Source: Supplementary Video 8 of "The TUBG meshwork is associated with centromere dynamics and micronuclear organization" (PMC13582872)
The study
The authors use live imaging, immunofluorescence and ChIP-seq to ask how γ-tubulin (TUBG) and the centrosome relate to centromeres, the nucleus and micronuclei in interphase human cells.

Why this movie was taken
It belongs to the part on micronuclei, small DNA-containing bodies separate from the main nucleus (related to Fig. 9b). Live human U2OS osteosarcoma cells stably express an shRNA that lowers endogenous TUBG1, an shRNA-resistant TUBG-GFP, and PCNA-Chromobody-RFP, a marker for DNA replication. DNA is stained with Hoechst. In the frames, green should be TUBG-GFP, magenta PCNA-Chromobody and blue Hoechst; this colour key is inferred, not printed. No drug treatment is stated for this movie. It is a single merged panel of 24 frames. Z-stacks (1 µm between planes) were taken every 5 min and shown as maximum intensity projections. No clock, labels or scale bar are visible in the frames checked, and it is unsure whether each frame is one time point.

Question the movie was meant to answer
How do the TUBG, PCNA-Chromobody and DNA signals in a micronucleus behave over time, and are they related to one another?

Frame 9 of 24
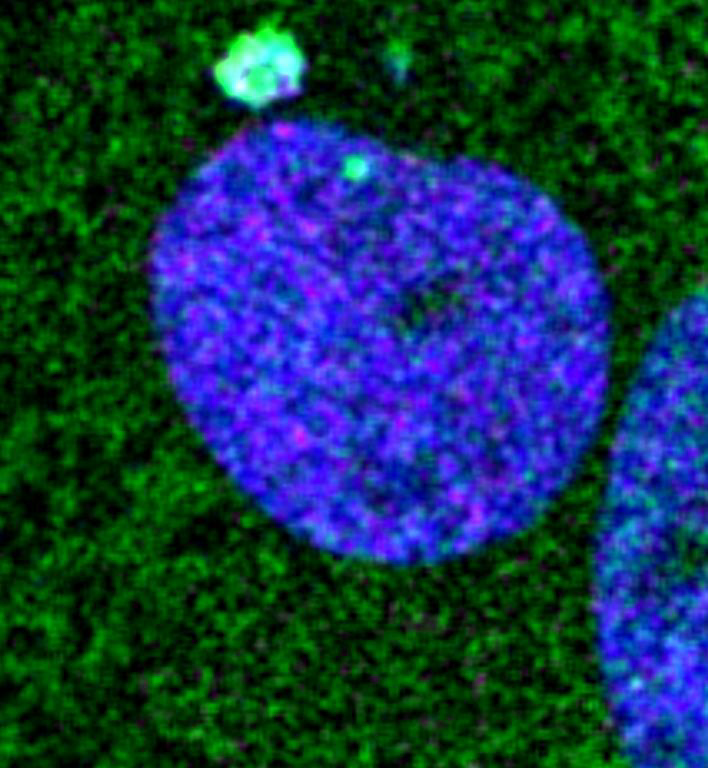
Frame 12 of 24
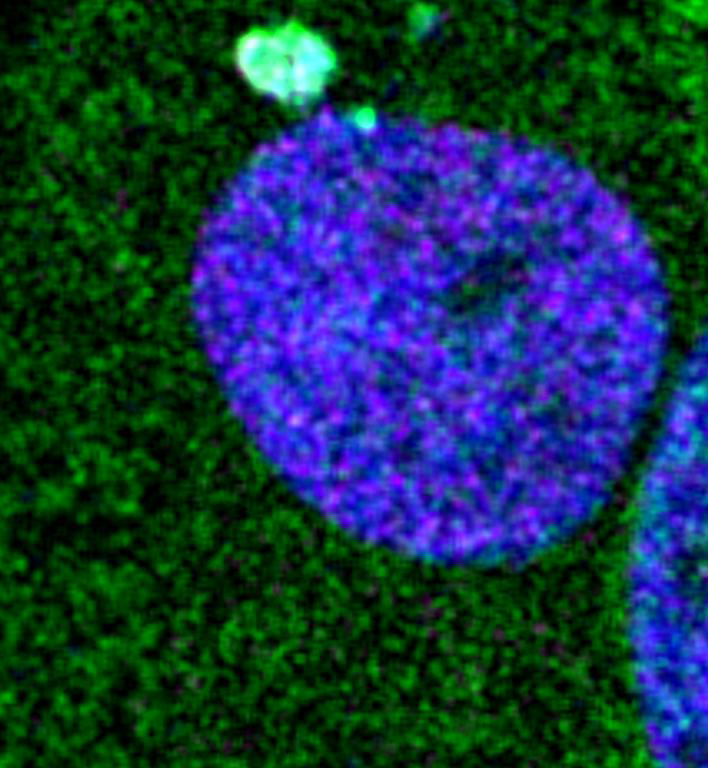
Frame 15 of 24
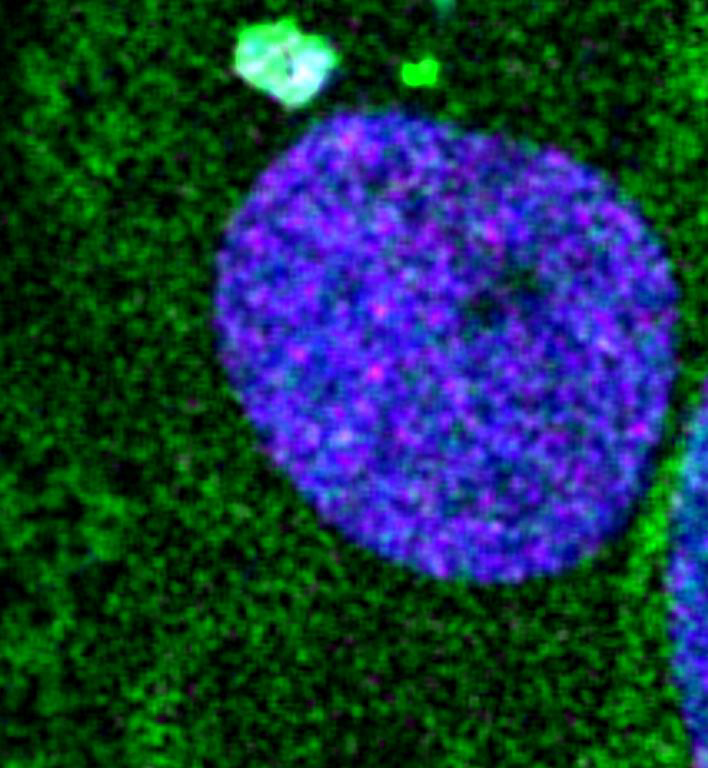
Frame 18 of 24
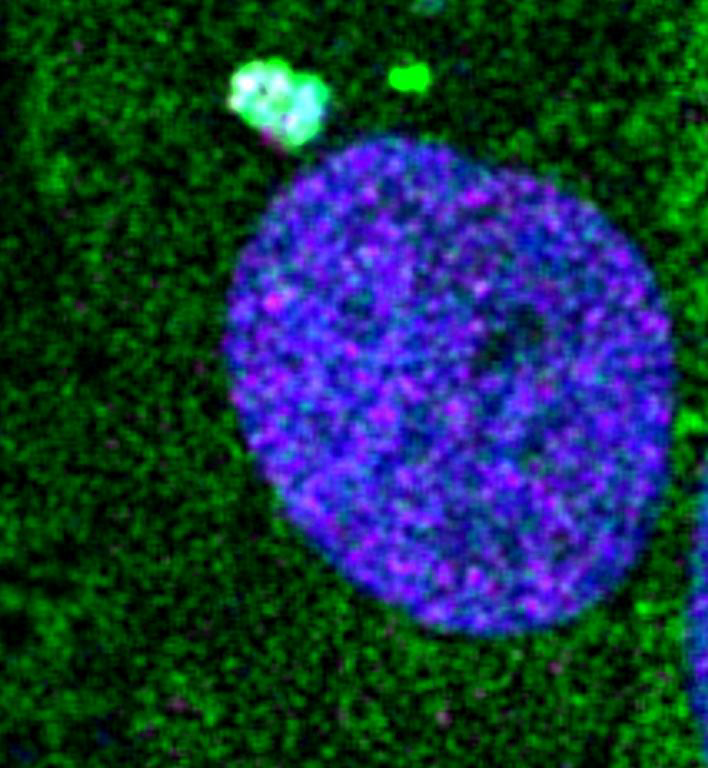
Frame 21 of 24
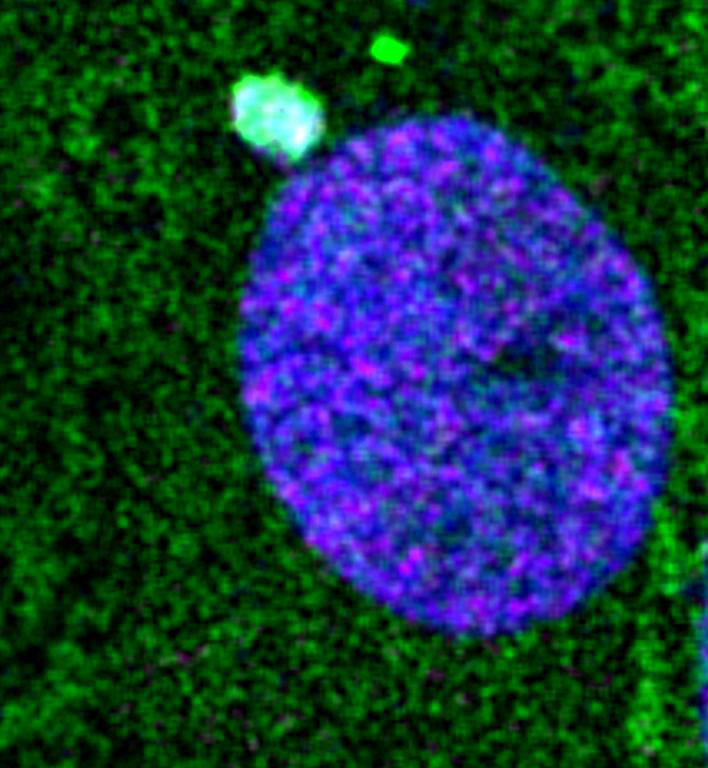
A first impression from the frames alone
PCNA is retained throughout the micronucleus-like body above the main nucleus's level, without replication-like foci. The near-white overlap is broad and lasts to the end, with a further PCNA gain in frames 22-24. The notes estimate 1.5-2 times the nuclear brightness. The detached centrosome is intensely TUBG-positive but not obviously PCNA-positive, so simple GFP bleed-through is unlikely. Normal S-phase PCNA is expected to form changing foci, though a body this small may not resolve them. Persistent uniform retention therefore suggests stalled replication, repair, aggregation or trapping rather than ordinary S phase.

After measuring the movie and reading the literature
One collapsed micronucleus holds extra PCNA probe
In one cell, a small pale DNA body beside the nucleus shrinks into a dense body and fills with gamma-tubulin, and a red probe for the replication protein PCNA then stays at about twice the main nucleus's level to the end of the movie; the movie cannot tell replication from repair or passive trapping.

What could not be tested comes first. No EdU, control red protein, envelope marker or repair marker was imaged with this body, and only this movie carries the PCNA probe. Everything below rests on one body in one cell; cause and mechanism are untested.

A small, pale, hollow DNA body lies beside the nucleus of a living U2OS cell. Between frames 6 and 9 (about 15 min if each frame is one 5-min time point) it shrinks by roughly 40% and becomes dense. Gamma-tubulin appears on its rim, breaks into patches and fills it.

The PCNA probe rises with it. It was under one fifth of the nuclear level in frames 1-6 and 1.6-2.2 times that level in 16 of 16 frames from 9 to 24, mean 1.84. In all 16 the body's core is redder than any body-sized patch of the nucleus. The first reader's central observation therefore holds. A distinct gain at frames 22-24 does not: frames 11 and 20 are as high.

Bleed-through is unlikely to be the main cause. At equal green the detached centrosome has 4-8 units of red where the body has 43-71. Against that, red follows green inside the body at frames 7-8 and green is largely clipped later.

PCNA is drawn in magenta, so it also fills the blue channel. After subtraction, Hoechst density rises 2-3-fold but its total only about 1.35-fold (1.6 at peak) before stopping, whereas raw blue triples and keeps climbing. PCNA per Hoechst is 2.6-4.9 times the nucleus, so density alone does not explain it.

'No foci' is not established. Texture is no stronger than grain, but lobes are visible, some pattern persists, and shams leave its origin unclear. The nucleus shows no S-phase foci for comparison, and a homogeneous probe is normal in G1. It cannot argue for stalling.

I favour collapse with the probe held on exposed chromatin. Ruptured or collapsed micronuclei collect CIP2A-TOPBP1 and RPA, and gamma-tubulin binds PCNA, the nearest known result. Out-of-step replication and trapping remain open. Two results count against a general or specific effect: a second tiny DNA- and TUBG-positive spot is not enriched, and in Video 7 a TUBG-filled body also holds lamin-mCherry, at about nuclear level.

The paper reports and plots the joint rise and claims only association. The Fig. 9b image could not be opened. What is left as new is the level and persistence in one body.

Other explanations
1. Ordinary but asynchronous S phase in the micronucleus (about 0.15). For: replication marker; micronuclei can replicate out of step (PMC6910827); foci in a body this small and grainy could be missed. Against: unmixed Hoechst does not grow after frame 9, and onset within about 15 min coincides with collapse. Not excluded: Hoechst here is a poor DNA-content measure and about 75 min is short.

2. Non-specific trapping of red protein, sticky or autofluorescent debris (about 0.2). For: three colours rise together in a shrinking body; in Video 7 lamin-mCherry is also held, 4 of 13 frames (43, 46, 47, 54) above the nuclear mean of about 52, though mostly near it. Against: it is not 1.6-2.2 times the nucleus there. A different protein and body, so no proper control.

3. GFP bleed-through (about 0.04). For: red follows green at frames 7-8 (r 0.57-0.59); green is clipped. Against: matched-green centrosome has 3-8 red against 43-125; the second TUBG-positive spot has little red.

4. Denser chromatin alone (about 0.04). Against: PCNA per Hoechst is 2.6-4.9 times the nucleus.

5. Body drifting into the imaged planes (about 0.02). Against: outline already visible in frames 2-6, projected stack.

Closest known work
NEAREST OPENED: PMC8219688 (keyword passages). Same lab, U2OS TUBG-shRNA/TUBG-GFP cells with the PCNA chromobody; gamma-tubulin has a PCNA-interacting motif, forms a complex with PCNA and helps recruit it to chromatin foci. Same: joint TUBG and PCNA accumulation on chromatin. Left as new: the level (1.6-2.2 times nucleus) and persistence in one collapsing micronucleus; no match for 'micronucle' passages was returned.
PMC10307639 (keyword passages): CIP2A enters ruptured micronuclei, and CIP2A-TOPBP1 form interphase puncta there. Differs: not PCNA or TUBG.
PMC6465242 (keyword passages): collapsed micronuclei enrich CHMP7/CHMP4B, RPA and cGAS. Differs: no PCNA or TUBG found.
PMC6910827 (keyword passages): micronuclei replicate (EdU) asynchronously. Supports rival 1.
PMC8080619 (keyword passages): review of rupture and delayed replication; cites Okamoto 2012 on lamina-negative micronuclei not replicating (title only seen).
PMC3447815 (keyword passages): PCNA chromobody is homogeneous in G1, focal in S phase.

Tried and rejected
Bleed-through as main cause: unlikely by matched green, but red co-varies with green at onset. Red saturation: rejected, at most 4% clipped. Bright nuclear patch as null: exceeded in 16 of 16 frames. Raw blue as a DNA measure: rejected, magenta puts PCNA into blue. Distinct PCNA step at f22-24: rejected. Foci by registered texture with injected spots and shams: inconclusive. Checks segmented the body poorly and a check crashed; their body values were not used (the small-spot values in a check were). Video 7 lamin-mCherry as a red control: not a proper control, mixed result.

